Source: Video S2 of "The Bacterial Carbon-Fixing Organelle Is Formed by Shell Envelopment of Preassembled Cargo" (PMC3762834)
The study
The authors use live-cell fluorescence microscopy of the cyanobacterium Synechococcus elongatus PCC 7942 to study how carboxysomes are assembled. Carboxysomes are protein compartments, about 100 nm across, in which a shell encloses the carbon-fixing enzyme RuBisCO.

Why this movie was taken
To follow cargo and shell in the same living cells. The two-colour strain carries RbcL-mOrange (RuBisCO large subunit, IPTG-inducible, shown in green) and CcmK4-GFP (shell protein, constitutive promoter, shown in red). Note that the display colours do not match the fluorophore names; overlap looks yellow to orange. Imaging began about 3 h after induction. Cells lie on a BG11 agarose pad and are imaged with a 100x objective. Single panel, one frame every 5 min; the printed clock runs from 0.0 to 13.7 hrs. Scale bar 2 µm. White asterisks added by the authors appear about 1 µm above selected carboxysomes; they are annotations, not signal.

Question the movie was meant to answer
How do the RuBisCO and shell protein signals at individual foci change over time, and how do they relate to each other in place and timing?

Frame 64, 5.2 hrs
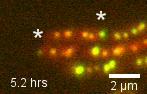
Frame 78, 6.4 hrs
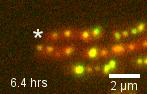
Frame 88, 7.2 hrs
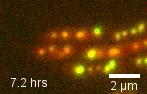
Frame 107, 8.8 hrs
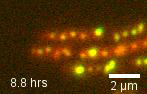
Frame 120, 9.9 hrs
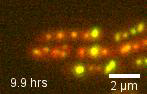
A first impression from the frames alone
While the polar cargo focus gains shell, its neighbour turns cargo-weighted: possible exchange of place or material. Seen in frames: to about 5.8 h the tip focus is dim and RbcL-weighted and the next focus is bright and mixed. At 6.2 h both look RbcL-leaning. At 6.4-6.6 h both look mixed. From about 7.0 h the tip focus is mixed, and the second focus is often the more RbcL-weighted one, on and off until about 10.5 h. My notes followed only the tip focus and read this as shell joining cargo. Inference: the two bodies may have swapped order in the tapered tip, the neighbour may have received new cargo or released a shell-poor seed, or motion between the two exposures may make the ratios flicker. A swap would remove one of the three cargo-before-shell cases.

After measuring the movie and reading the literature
Carboxysome at cell tip gains shell without swapping
In one pair of neighbouring carboxysomes that seem to trade colours at a cyanobacterial cell tip, tracking shows that the outer one gained shell protein while its neighbour kept nearly the same cargo-to-shell ratio.

A carboxysome is a protein shell built around packed RubisCO. Here the authors mark a focus at a cell tip that starts as cargo with little shell. The first reader saw it turn mixed while the next focus inward turned cargo-weighted, and suggested a swap of places or material. If true, one of three cargo-before-shell cases would fall.

Three limits come first. This is one pair in one cell. A repeat in the movie's top cell failed because the tracker jumped to a brighter focus. Identity across 5-min gaps cannot be proved without marking.

I fitted both foci jointly in each channel in every frame from 40 to 130. The relative colours do reverse: the neighbour has the lower shell:cargo ratio in none of frames 50-60 and in most frames after 73. But the change lies in the tip. Its shell signal climbs about fourfold in a step near 5.9 h lasting about 45 min, while its cargo nearly doubles more gradually. The neighbour's ratio after the step is 1.04 (0.91-1.07) or 0.99 (0.90-1.03) of its earlier value, by two measures; a 10% drop would have been detected, a 5% drop would not.

A swap at the step fails on three counts. The bodies stay at least 0.66 µm apart during it, neither moves more than about 0.19 µm between frames, and the inner slot never shows the shell loss that arrival of the shell-poor body would cause. The kymographs show two uncrossed tracks. A later swap, once the two look alike and come within 6-7 px, is not wholly excluded but would not affect the authors' reading.

Transfer fails as the main cause: total shell of the pair rises by about half. Against a fully static neighbour, its shell signal falls 13-18% and its cargo about 10%. One nearby focus fades likewise, others across the field do not, so I cannot name the cause, and a small handover stays possible.

The flicker is scatter of about 0.1 in the ratio, unrelated to red-green displacement. Low fits at frames 112-114 coincide with a third focus.

The other two movies have no shell label. One close pair in S3 has the same order before and after contact, but is ambiguous during it.

The paper already reports the true event: shell arrives late and completes within two hours (Figure 3, Figure S5, movie caption). It does not plot this neighbour. The measurement supports the authors' case for this focus and gives no evidence for exchange. Shell closure and the source of the added shell are untested.

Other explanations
1. Order swap at the shell step (0.02). Against: separation, step size and failed slot prediction.
2. Swap after the two had become alike, frames 83-110 (0.03). Separation falls to 6-7 px at frames 83 and 94-96, and near-equal ratios make a swap hard to see; the tracks show none. It could not explain the earlier shell gain or remove the cargo-before-shell case.
3. Neighbour hands shell to the tip (0.03). For: neighbour shell falls by about 12-14 units, a significant fall. Against: tip gains about 64-70, cargo falls too, one other focus fades equally, and frame-to-frame shell changes are not anti-correlated (fit rho 0.09, p 0.65; aperture rho -0.16, p 0.39). A small share is not excluded.
4. Neighbour takes in cargo or releases a seed (0.02). Against: its RbcL falls slowly, without a step. The faint third focus from about frame 100 appears on the outer side of the tip focus.
5. Movement between exposures makes the ratio flicker (contributes to scatter only). No correlation of neighbour ratio with red-green displacement (rho -0.21, p 0.26) or x position (rho -0.04, p 0.83). Scatter of about 0.1 explains the "on and off" look.

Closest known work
PMC3762834 (source, opened; nearest): same event, late and fast shell arrival on a RubisCO seed. What is left as new is only a measured, flat neighbour ratio for 1 pair.
PMC6635877 (opened, passages): tracked carboxysomes in the same species show slow non-Brownian motion, mean D 0.28-2.76 x 10^-5 µm2/s depending on light; no pairwise composition over time in the passages read.
PMC6328274 (opened, passages): McdAB positioning; makes retained order plausible but does not test swapping in the passages read.
PMC9132943 (abstract in search only): states that beta-carboxysomes use only the cargo-first route.
No hit in my searches described exchange of place or shell between neighbouring carboxysomes; openly licensed titles and abstracts only.

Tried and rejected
Duplicate frames: none found. Swap: continuous tracks, kymographs in both channels, predicted-slot comparison. Transfer: summed signals and anti-correlation. Exposure lag: ratio vs displacement. Step in neighbour: constant, line and logistic compared; the same fit finds the tip step; injected drops give the detection limit. Reference foci: only x~70 is usable; "topx70" drifted onto it and "top x57" onto another focus. Also against a simple common fading: "rt134" and "bottom faint" changed little in red (57 to 55; 50 to 50), and "right117" rose slightly (71 to 75), so fading is not uniform across the field; their identity was not checked. Failed: second-pair test in the top cell. S3 fit moves abruptly at frames 65-66 and is not used after 64. Main-movie fits after about frame 112 are unreliable.

